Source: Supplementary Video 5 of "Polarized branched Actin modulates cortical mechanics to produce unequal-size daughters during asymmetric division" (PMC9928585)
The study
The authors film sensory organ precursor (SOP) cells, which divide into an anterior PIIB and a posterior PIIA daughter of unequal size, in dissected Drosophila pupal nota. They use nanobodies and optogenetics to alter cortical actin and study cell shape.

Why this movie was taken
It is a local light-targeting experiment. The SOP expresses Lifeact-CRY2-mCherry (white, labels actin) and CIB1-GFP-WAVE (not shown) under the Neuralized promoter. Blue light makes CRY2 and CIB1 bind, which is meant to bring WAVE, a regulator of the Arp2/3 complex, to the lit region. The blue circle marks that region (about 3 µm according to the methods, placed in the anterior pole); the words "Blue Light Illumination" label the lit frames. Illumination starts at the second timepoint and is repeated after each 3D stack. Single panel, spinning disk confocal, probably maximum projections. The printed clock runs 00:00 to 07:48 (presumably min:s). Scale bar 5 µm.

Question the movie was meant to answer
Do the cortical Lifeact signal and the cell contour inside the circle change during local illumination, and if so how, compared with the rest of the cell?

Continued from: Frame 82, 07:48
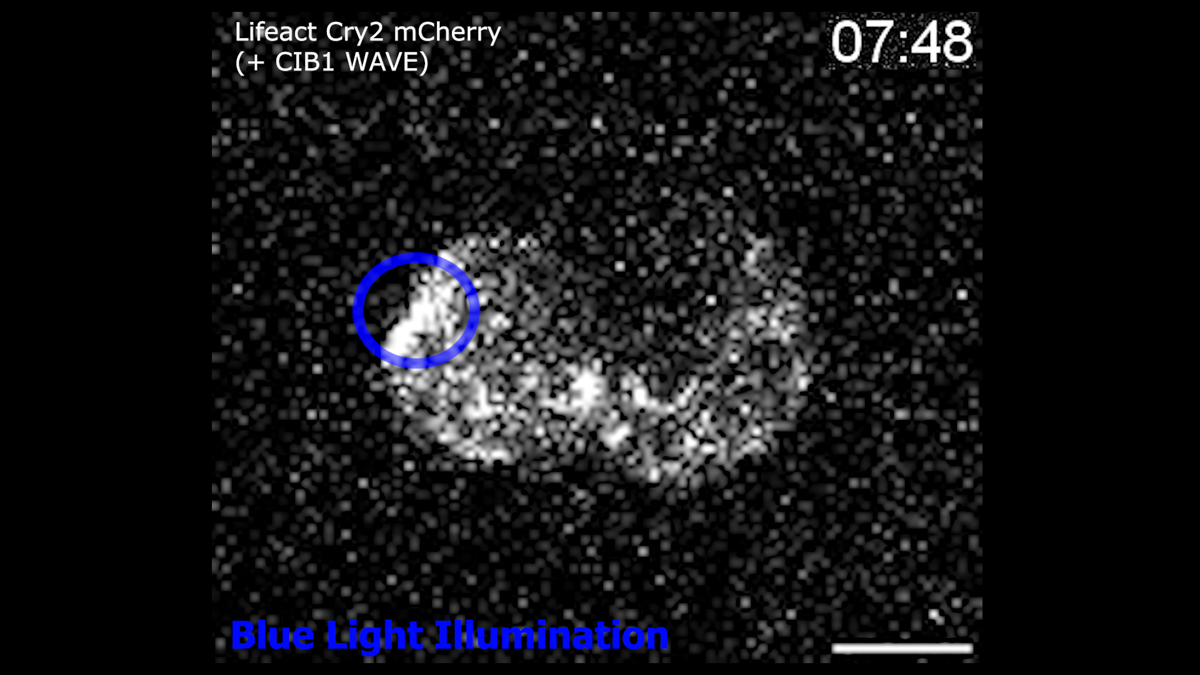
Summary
The dividing SOP shapes its daughters by balancing cytoplasmic pressure against the actomyosin cortex, while a contractile ring separates them. At 00:00 Lifeact marks a thin, fairly even cortex around the anterior, future PIIB and the larger, posterior future PIIA, with dense actin between them. That central mass becomes compact and off-centre by 01:26, consistent with a constricting ring or its remnant, and shrinks to a small focus by 07:48.

Light should recruit CIB1-WAVE to Lifeact-CRY2 on existing filaments, letting Arp2/3 add branches. PIIB's lit edge forms a slight shoulder by 01:26, gathers a continuous Lifeact arc by about 03:10 and flattens by 03:36. A second shoulder is present at 05:55. From about 06:12 Lifeact rebuilds strongly, and by 06:56 the edge withdraws into an oblique facet, which deepens until 07:30. A cortex stiffened by branched actin could explain the facet. Raised tension alone fits less well, because this study's other movies link more branched actin at a pole with a larger daughter. Neither was measured here.

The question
Yes for Lifeact: the lit rim goes from about 1.1 times PIIB's interior to 1.3 by 03:10, then to at least 1.5-1.6 from 06:47, when it exceeds every other cortical region. Display gain rises with time, so only such ratios count, and late saturation makes the last values minimum estimates. PIIA's posterior cortex shows no gain; PIIB's unlit mass-side rim brightens earlier but ends weaker.

The lit contour makes small shoulders (01:26, 05:55), then flattens inward by up to about 1.2 µm between 05:55 and 07:30, ending roughly 0.7 µm inside its first position, with no lasting bulge. This part is less specific: PIIA's unlit flank swings by 0.5-1 µm, PIIB's unlit rim beside the circle also withdraws about 0.7 µm after 05:55, and an unlit SOP bulges too (Supplementary Video 1).

Cause is not established: this is one cell with a brief pre-light baseline. CRY2 can cluster within about 100 s of light when held on a membrane (PMC5601944). However, the same Lifeact-CRY2 lit with CIB1-Arpin gains no comparable rim (Supplementary Video 3), which argues against clustering alone, although the lit area and timing differ.

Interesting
First, Lifeact at the lit cortex rises in two steps, by 03:10 and after 06:04. New filaments may bind more Lifeact-CRY2 and recruit more WAVE, a positive feedback. Confidence is low; cumulative light could suffice. Test with a membrane-anchored CRY2, an independent actin reporter, CIB1 without WAVE and Arp2/3 inhibition.

Second, PIIA's side facing PIIB dims from about 00:45, is almost black by 06:30, and the fade then spreads to PIIB's adjoining side. Actin may redistribute, or the daughters may tilt out of the imaged depth, which would also exaggerate the facet. The dimming is clear, the cause uncertain. Compare unlit divisions in full depth, with a membrane marker.

Third, a streak in PIIA shortens into a rod that persists for minutes beside the shrinking central mass, whereas an unlit SOP keeps a broad Lifeact-rich interface (Supplementary Video 1). The rod may be an actin bundle linked to the ring remnant or new interface. Confidence is moderate that it is actin, low on function. Image it with myosin and septin markers, without CRY2, then ablate it.

